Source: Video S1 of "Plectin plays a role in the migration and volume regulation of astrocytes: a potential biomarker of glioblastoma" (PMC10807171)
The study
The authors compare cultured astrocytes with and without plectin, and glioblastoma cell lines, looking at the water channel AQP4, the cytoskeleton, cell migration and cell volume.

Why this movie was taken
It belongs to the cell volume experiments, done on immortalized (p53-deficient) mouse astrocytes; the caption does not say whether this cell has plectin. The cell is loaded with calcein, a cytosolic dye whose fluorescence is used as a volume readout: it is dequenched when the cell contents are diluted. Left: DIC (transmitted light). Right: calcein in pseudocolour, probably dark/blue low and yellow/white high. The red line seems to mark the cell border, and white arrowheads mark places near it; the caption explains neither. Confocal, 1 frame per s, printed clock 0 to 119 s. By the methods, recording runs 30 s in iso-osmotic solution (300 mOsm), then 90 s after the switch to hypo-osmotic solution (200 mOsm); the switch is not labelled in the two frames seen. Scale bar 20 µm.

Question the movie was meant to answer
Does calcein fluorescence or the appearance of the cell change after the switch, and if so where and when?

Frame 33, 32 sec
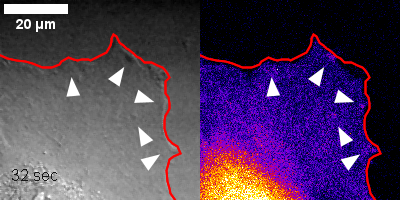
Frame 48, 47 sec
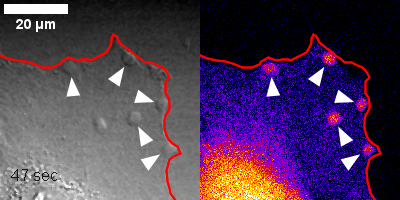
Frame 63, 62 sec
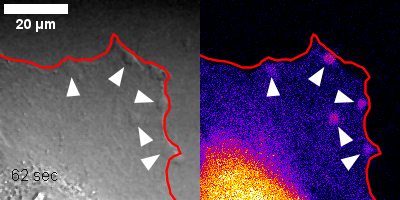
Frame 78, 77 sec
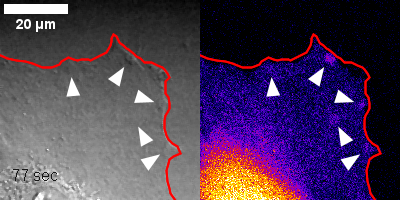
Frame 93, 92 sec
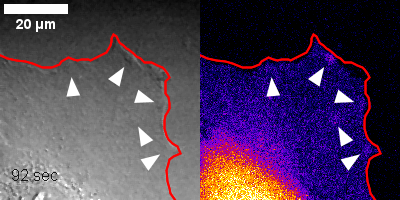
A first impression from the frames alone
Blebs grow together but retract one by one under presumably continued hypo-osmotic exposure. Frames show growth within about 5 s at all sites, then loss over tens of seconds in a site-specific order: leftmost first, then lower-corner, inner and side blebs, with the upper one last. Inference: onset follows a shared trigger (cell-wide pressure), while withdrawal is set locally, probably by cortex reassembly and actomyosin. A global fall in pressure, bleaching or a single focus shift would be expected to dim them more in parallel. The stimulus is presumably still present, so the cell seems to adapt.

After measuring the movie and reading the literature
Swollen bumps shrink together, slightly out of step
In one astrocyte given dilute solution, five of five small bumps near its edge swelled within seconds and then shrank over the same half minute, with half-shrink times about 8 seconds apart, so they overlapped rather than shrinking one by one.

What decides the cause is missing: this is one cell, one stimulus and one optical plane, with no actin, myosin, calcium or ion measurement and no second movie. What follows is timing in five blebs.

Growth is shared by five of five. Half-rise times lie between 33.8 and 35.3 s on the clock and peaks come at 41-45 s, at 310-481 % of baseline. None of 288 test discs elsewhere in the cell exceeded 1.55 times baseline. DIC shows rounded bumps at the same places.

The loss has a small order. Half-fall times are left 57.2, corner 57.8, inner 60.5, side 61.1 and upper 65.3 s. The order holds at all four measuring radii, but left and corner overlap, as do inner and side. DIC separates early from late in the same way and swaps neighbours at both ends; with five points the agreement is not significant. 'One by one' is wrong: from 55 to 67 s all five are part-way down together, and four of five follow nearly one curve. Only the upper bleb stands apart, with a long tail.

The first reader argued that a global fall in pressure would dim the blebs in parallel, and therefore favoured local control by cortex and actomyosin. Much of the decay is in fact parallel, which weakens that argument. Yet the global account also met contrary evidence. The outer lamella recovers half its swelling at 38-44 s, before the blebs do at 56-64 s, and begins to fall before they peak. Bleb and lamella do not fluctuate together once the trend is removed. The lamella beside a bleb does not predict when that bleb shrinks; the left and upper sites go the opposite way. I therefore hold a mixed account, a cell-wide recovery slowed differently at each bleb, at about 45 %, and mainly local withdrawal at 35 %. Outer lamella ends 11-15 % below baseline, so focus or dye redistribution is not excluded. Bleaching and lateral drift are too small to matter.

The paper already reports the essentials. It links calcein changes in peripheral regions to bleb-like protrusions in this video, and Figure 7 plots their rise, their fall and a wide spread of half-times around 20 s, slower than the whole cell. The 14-21 s measured here from each peak falls inside that spread. Both supplements' texts are silent on it. CHO cells likewise bleb within a minute of dilution and retract within 5 min. What remains unreported is the order within one cell and its lag behind the lamella, a small detail until repeated in many cells.

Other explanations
1. Withdrawal set mainly at each bleb by cortex reassembly and myosin: about 35 %. For: lag behind the lamella, stable order, upper outlier, general bleb biology. Against: near-identical decay in 4 of 5 blebs. Unequal rates do not prove local control, since a global fall on blebs of different size or neck would also give them. With n = 5, half-time does not track amplitude (rank correlation 0.6, p = 0.28), area (-0.3, p = 0.62), distance from the soma (0.7, p = 0.19) or rise time (0.5, p = 0.39); too few to exclude any.
2. Focus change and optical sectioning: about 15 % as a main cause of the stagger, lower for the loss. For: one optical plane, disturbance of the DIC at 29-31 s, outer bands below baseline. Against: DIC shapes vanish on the same schedule, soma texture is steady from 44 s, drift is 0.15 px or less. DIC contrast before and after the switch cannot be compared.
3. Bleaching: under 2 %. Pre-switch slopes +1.4 to -4.6 % per min.
4. Uneven solution arrival or return: about 3 %. Half-rises span 1.5 s and the inner bleb rises last but the upper falls last.

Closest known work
Nearest: PMC10807171 (source; opened): same blebs, rise, recovery and spread of half-times; pools regions. Left as new: only the order and roughly 8-s stagger of five blebs in one cell, and their lag behind the lamella in that cell.
PMC7750460 (opened, passages): CHO cells at 189 mosM and lower bleb within the first minute and retract within the first 5 min; slower sampling, no per-bleb timing.
PMC4632591 (opened, passages): blebs in general expand for 10-30 s and retract over 1-2 min with a re-formed cortex, and a model adds membrane shrinkage; not osmotic.
PMC7817837 (opened, passages): expansion is faster than retraction, with cortex reassembly tied to ERM and calcium; not osmotic.
PMC2809319 (abstract only): calcein volume response to hypotonic shock in kidney cells; no blebs mentioned there.
Searches 7-9, 14, 15 and 19-21 showed no per-bleb order under hypotonic shock, in the open-access subset only.

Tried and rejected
Saturation (none). Chance bright spots (0 of 288 discs). Lateral drift and bleaching. Radius or background as source of the order. Rise order, size, amplitude or distance as predictors (none significant, n = 5). Local lamella as predictor of bleb order (came out opposite). A DIC object moving past the inner bleb to the border at about 45-60 s is probably debris; it crosses the corner region near 57-61 s and weakens DIC timing there. The first band and drift run failed (end of) and was repeated. My first view, that the lamella's decline largely explains the blebs, was lowered after a check.

